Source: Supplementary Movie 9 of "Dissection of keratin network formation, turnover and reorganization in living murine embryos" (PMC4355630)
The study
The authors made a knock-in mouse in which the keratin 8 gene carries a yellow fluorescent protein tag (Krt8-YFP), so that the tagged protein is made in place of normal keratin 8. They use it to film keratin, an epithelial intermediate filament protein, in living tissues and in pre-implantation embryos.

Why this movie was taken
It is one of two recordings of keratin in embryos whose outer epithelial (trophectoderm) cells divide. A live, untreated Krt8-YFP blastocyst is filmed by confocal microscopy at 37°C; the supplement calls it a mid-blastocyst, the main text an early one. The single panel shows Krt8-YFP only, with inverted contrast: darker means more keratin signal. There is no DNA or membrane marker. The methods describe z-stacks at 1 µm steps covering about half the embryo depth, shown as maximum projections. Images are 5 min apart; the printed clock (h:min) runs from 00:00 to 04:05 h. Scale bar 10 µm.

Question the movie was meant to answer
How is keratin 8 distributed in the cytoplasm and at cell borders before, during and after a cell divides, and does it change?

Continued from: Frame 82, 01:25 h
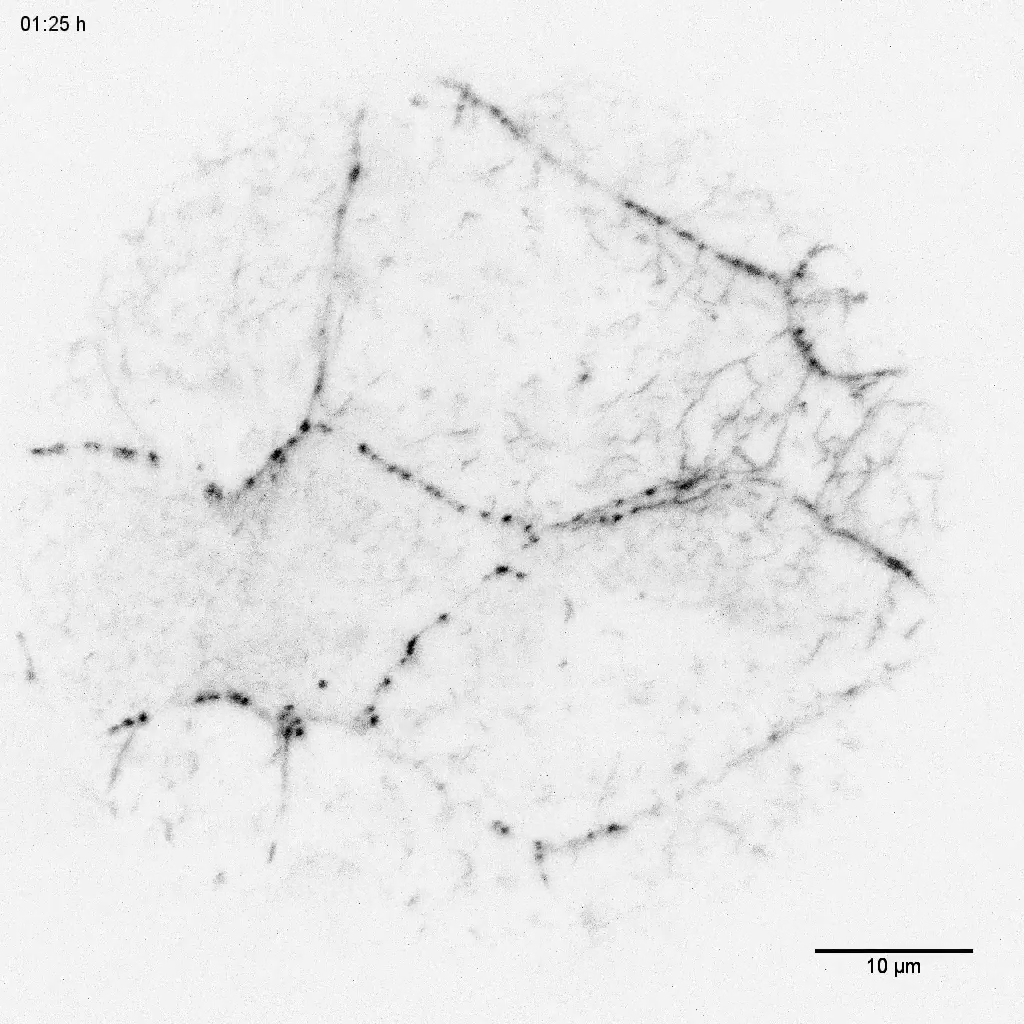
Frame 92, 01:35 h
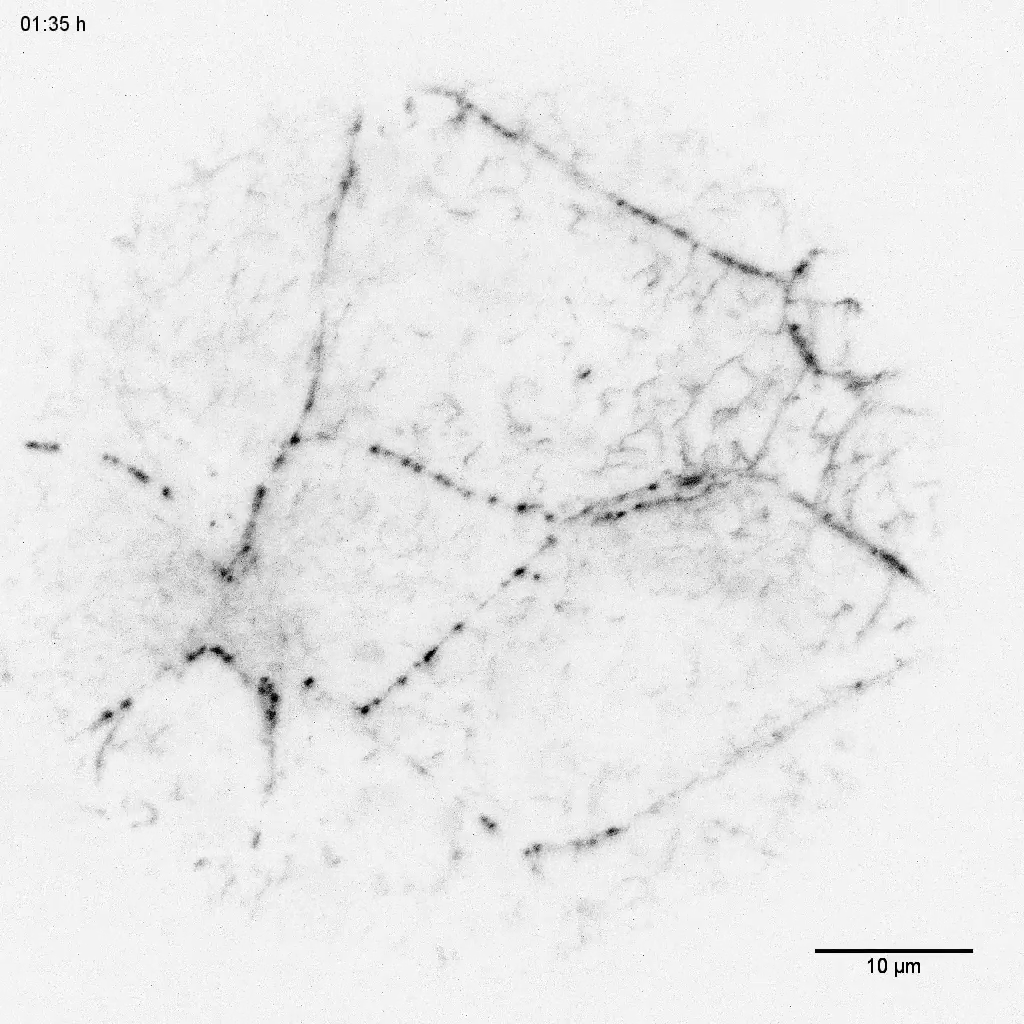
The large trophectoderm cell is well into cytokinesis, with its furrow cutting deeply from both sides. The gap across its middle narrows from about 12-13 to 5 µm, losing roughly 5 µm in the first five minutes and 3 µm in the next. The upper notch advances further than the lower. A haze-filled bridge still joins the halves, so separation is incomplete.

The halves also move apart: right-hand border beads shift outward by about 1 µm and left-hand beads shift left, while distant junctions hardly move. The ring probably displaces cytoplasm toward both poles, perhaps with spindle elongation.

The furrowing membrane keeps its keratin beads, and neighbours fill the notches, so their attachments probably survive. The upper notch's right flank lengthens and its beads spread; its left flank carries little keratin.

Keratin haze is densest around the bridge, with fine streaks, but in the right half it keeps falling, by nearly a fifth in these ten minutes. Short, fine keratin pieces return there at the same time, at least as many per area as in this cell at 00:00 h and far more than at 00:45-00:55 h under a similar haze. Dispersed keratin is probably already reassembling while the furrow closes. No continuous mesh has formed.

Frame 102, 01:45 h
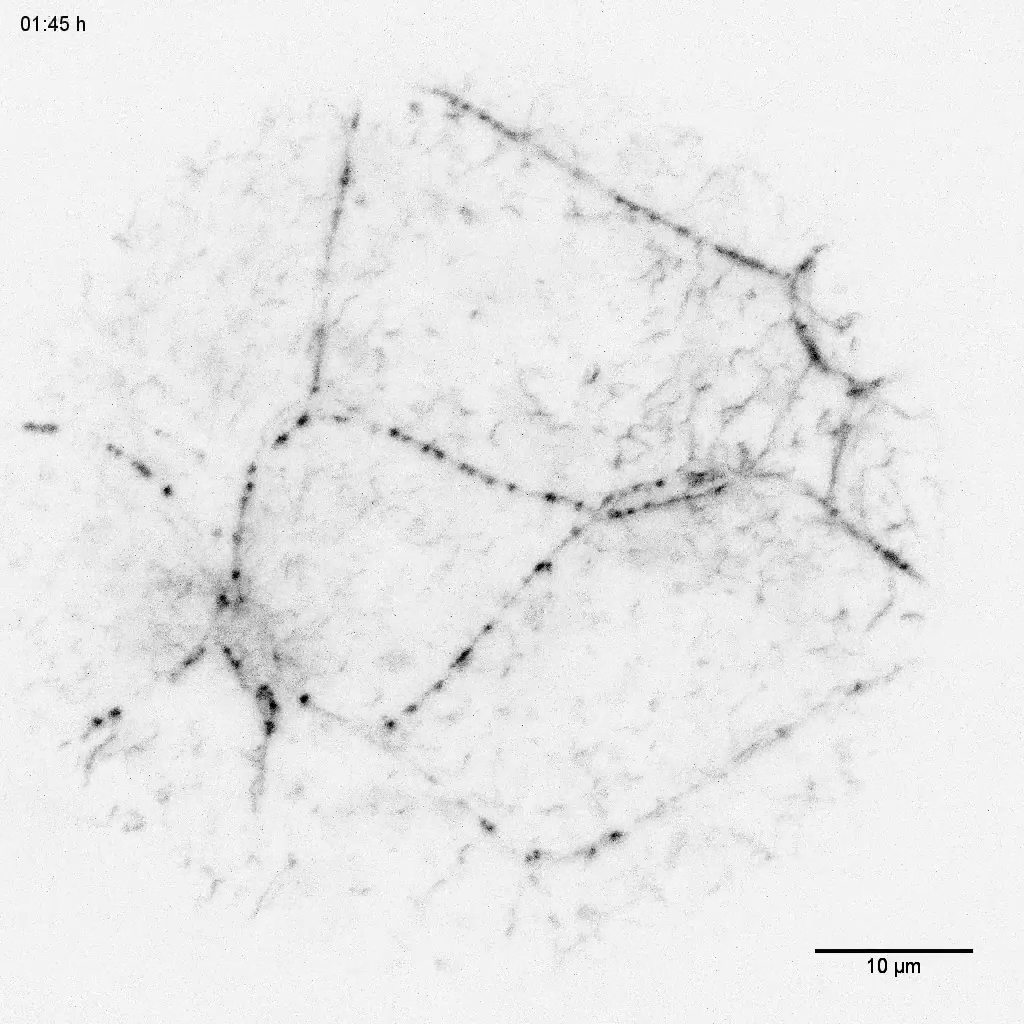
The dividing trophectoderm cell is finishing its ingression slowly while its right-hand half already spreads back into the sheet. The gap across the furrow closes from about 5 to under 3 µm, mostly in the first five minutes. A hazy bridge remains, so I cannot call abscission; a midbody may be blocking further closure.

The right half's right-hand border moves outward by 1.5-2.5 µm and its upper junction by about 1.3 µm, while distant borders barely move. The border between the right-hand neighbours shortens from roughly 12 to 9 µm, reversing the 00:55 stretch. Falling cortical tension after mitosis probably lets the cell flatten, helped by cytoplasm displaced from the furrow.

Border keratin is kept: beads spread along the upper furrow flank, which lengthens by about a third, and the lower arc of beads splits onto two flanks. Haze beside the bridge now shows streaks radiating into both halves, which modestly favours reassembling filaments over folded membrane. The right half's haze is now more than a third below its 01:15 h peak, and its cytoplasm holds scattered short filaments at about the density seen before rounding, though no connected mesh.

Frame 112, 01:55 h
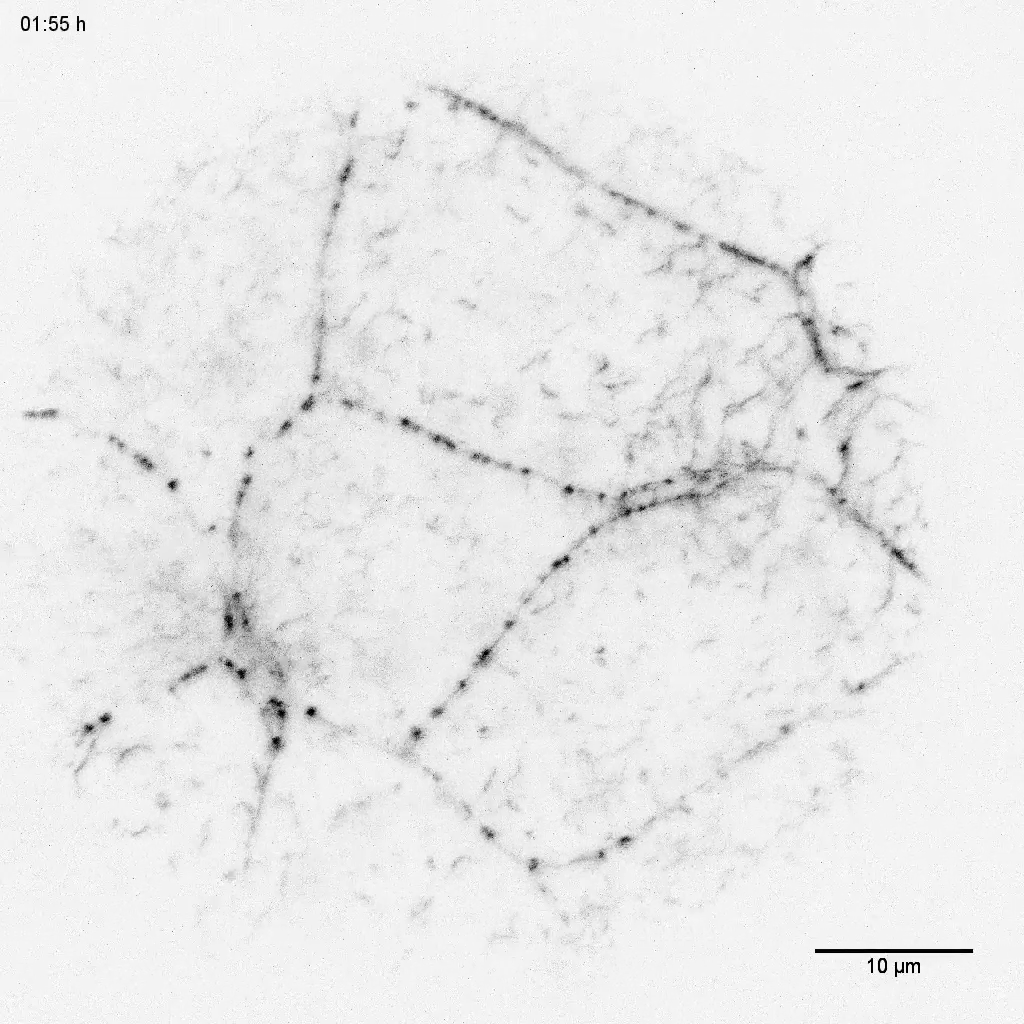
The right-hand daughter keeps re-spreading into the sheet while the furrow has nearly stalled, so the trophectoderm is probably already restoring its flat shape before the daughters have fully separated. The daughter's right border moves outward by another 1-1.7 µm at a steady pace, its upper corner rises and its lower left beads move down by about 1 µm. Opposite edges separating points to spreading rather than drift. The border between the right-hand neighbours shortens again, slightly.

At the furrow, the upper notch advances by just over 1 µm, but the lower one retreats, so the bridge narrows by less than 1 µm. Beads at the upper notch now form two short parallel rows, probably the daughters' facing flanks drawn into a narrow cleft. They could become anchoring sites on the daughters' shared border. The lengthening right flank has few beads in its deepest stretch. Along the daughter's border with the lower right neighbour, the faint stretches between beads are strengthening again, so keratin links there seem to be returning.

Streaked haze still surrounds the bridge, but elsewhere in the daughter it keeps clearing. Short filaments dot the cytoplasm at about the density this cell had before mitosis, so the short-filament pattern has largely come back, though not the denser network of its upper right neighbour.

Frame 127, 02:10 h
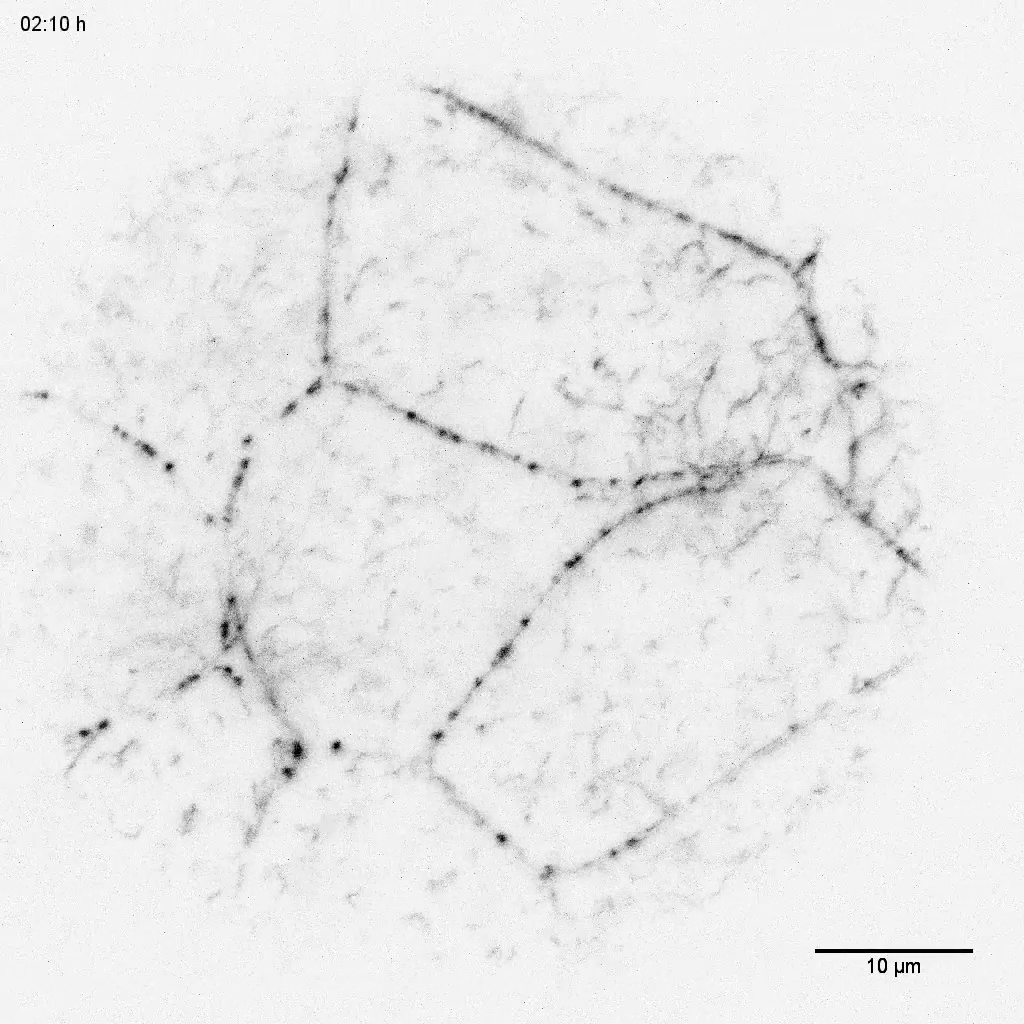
Both daughters are now flattening back into the trophectoderm, with their shared waist almost fixed. The right daughter's lower left beads move down and outward by about 2.5-3 µm at a nearly steady pace. Its right border advances just over 1 µm, then almost stops in the last five minutes. Farther right, the two keratin rows between its neighbours part, probably as its retracted tip wedges back in. The left daughter's upper beads rise about 1 µm while its lower ones barely move, its first clear sign of spreading.

At the furrow, the paired bead rows persist and the gap hardly changes, so abscission remains unproven. The haze beside the bridge thins, and a fine keratin line sharpens from the notch to the lower bead cluster, probably the right daughter's flank being stretched straight, partly against its sister.

Short filaments become slightly more frequent in the right daughter's cytoplasm, now somewhat above the density this cell had at 00:00 h. The diffuse haze away from the bridge has fallen to not far above the neighbours' background. Both fit keratin leaving the dispersed pool for filaments. The daughter's network still carries fewer filaments than its upper right neighbour's, which has grown denser than at the start.

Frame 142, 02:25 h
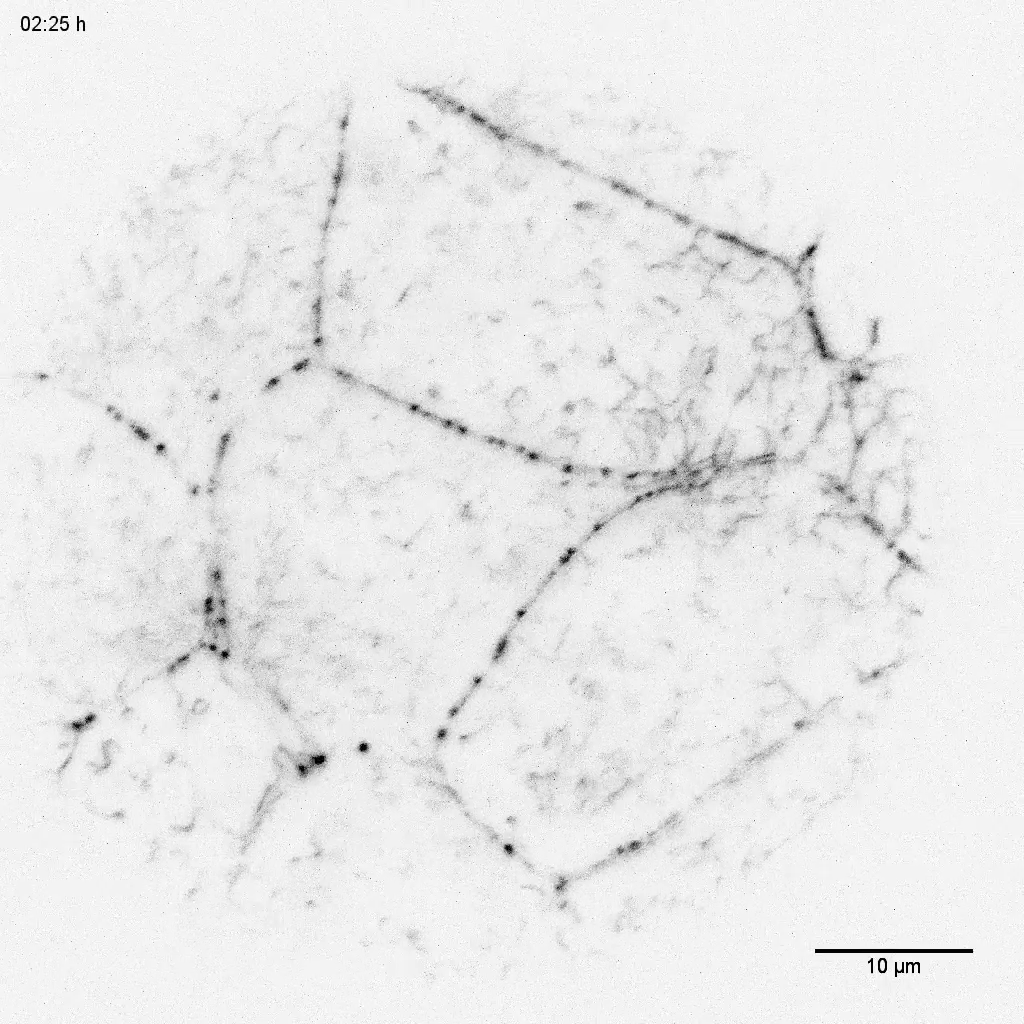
The right daughter is still relaxing into the sheet, now mainly along its lower left rather than pushing right. The bead cluster there slides steadily away from the furrow, about 1.5 µm in 15 minutes, while the furrow region shifts up and left by up to 1.9 µm. The border between them lengthens by about 2-3 µm and its keratin line becomes faint and broken, as if a limited keratin supply is being stretched. The corner where the lower neighbours' own border meets this line hardly moves, so the cluster is probably sliding along the daughter's bottom edge and need not mean that the neighbours exchange contact. Part of the upward shift is shared by the left side of the embryo, so the left daughter's spreading is uncertain.

The paired bead rows remain and the waist hardly changes; abscission is still unproven. The right daughter's short filaments stay at about their pre-mitotic density while its haze settles to the neighbours' level, so the diffuse keratin of mitosis has largely gone from its cytoplasm away from the bridge. Between the right-hand neighbours, part of the border signal fades beside a more branched filament mesh, through remodelling or movement out of the imaged depth.

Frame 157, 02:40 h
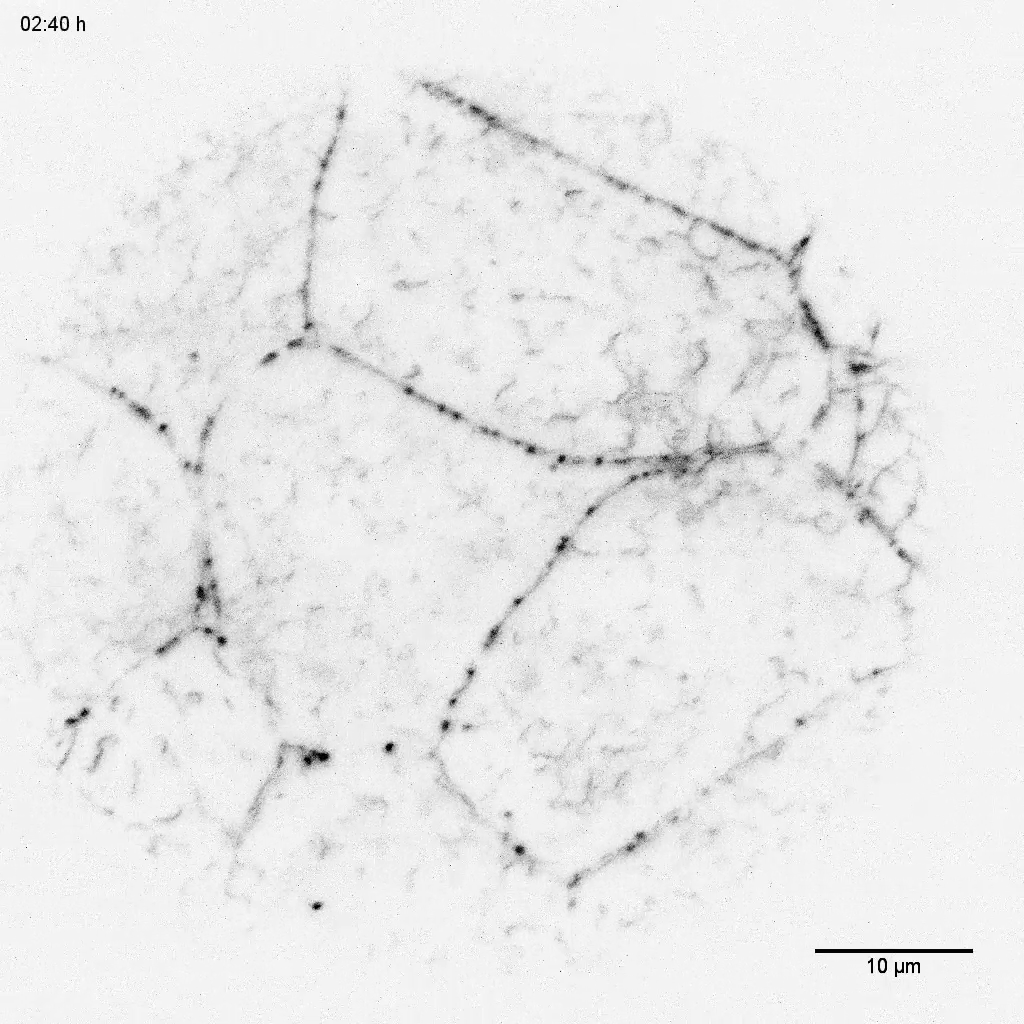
The daughters now seem to be closing up the upper cleavage notch between them, with the right daughter's outward spreading nearly finished. The notch's facing flanks approach from about 4 to 3 µm, mainly after 02:30 h, and the two beads at its base go from about 1 µm apart to almost touching. Nearby borders shift together up and left by about 1 µm, but drift cannot narrow a gap. Adhesion may be zipping the flanks together as the upper neighbour withdraws. The paired rows below persist, and abscission remains unproven.

At the lower left, the faint border line meets the lower neighbours' border just left of the bead cluster. The lone bead moves about 1 µm farther from the cluster, as the bottom border's keratin redistributes. Along the daughter's border with the upper right neighbour, the stretches between beads regain most of the signal they had before rounding, so the border again looks like a continuous beaded line.

The right daughter's short filaments hardly change in number and stay near their pre-mitotic density. The upper right neighbour has about twice as many and shows a compact mesh above the border convergence. A new bead near the embryo's lower rim probably turned into the imaged depth.

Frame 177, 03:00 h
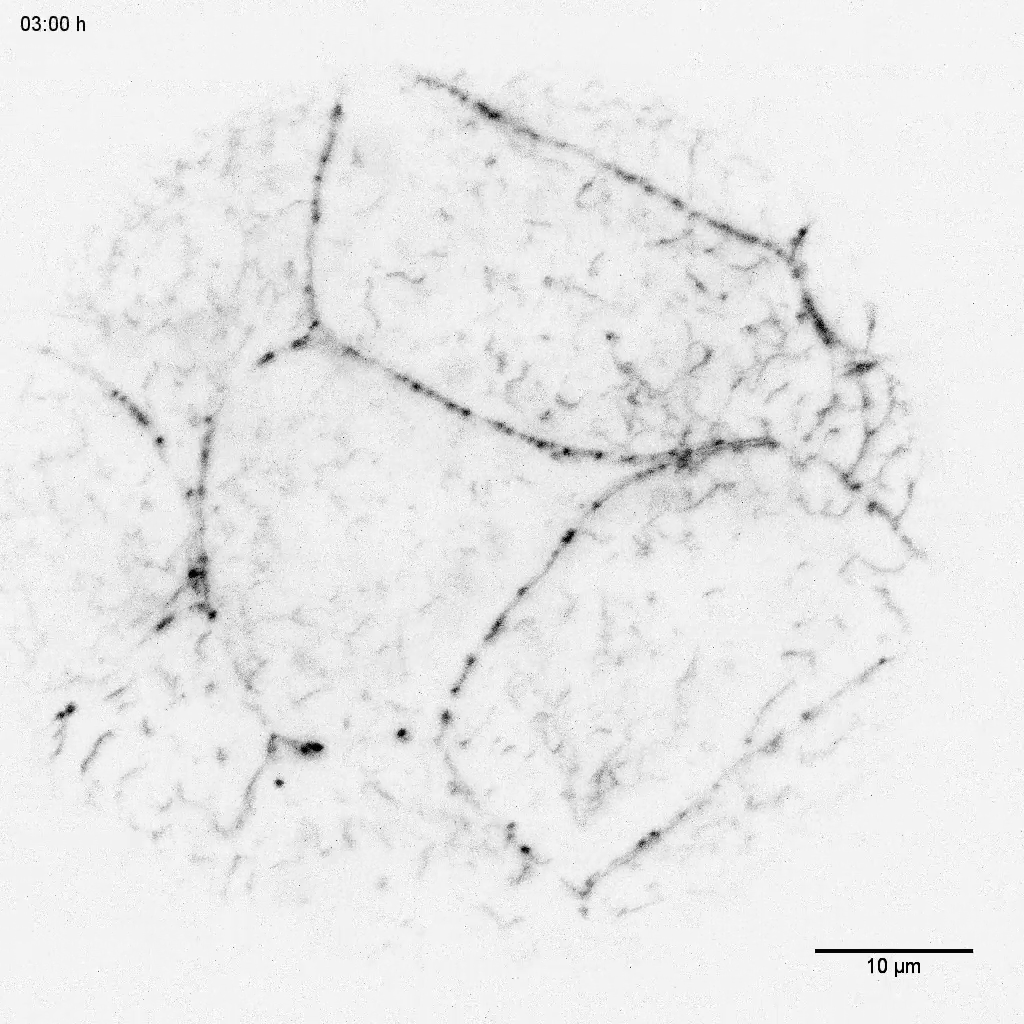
The daughters' contact is being remodelled from both ends, while the right daughter's outward spreading has largely stopped. The beads at the base of the upper notch move down as the lower furrow cluster moves up. The seam between them shortens from about 8 to 5 µm, mostly in the last five minutes. Drift cannot bring opposite ends together, but residual contraction or a tilting contact could. The notch has deepened without narrowing further, so the zipping I proposed at 02:40 looks doubtful. The lower paired rows look more compact, with keratin retained; abscission remains unproven.

A bead that began apart, between the notch flanks, travels steadily about 4 µm to the right daughter's flank. It may be mobile keratin or part of a sloping membrane moving in projection.

The right daughter's short filaments hold at about the density this cell had before mitosis, without building a denser network. The upper right neighbour's filaments, by contrast, become more numerous, reaching about twice their starting density, as its compact mesh opens into more separate strands. The lower right neighbour gathers filaments toward its lower corner. Cells that are not visibly dividing are therefore remodelling and enlarging their networks, although a small change of depth could add to this.

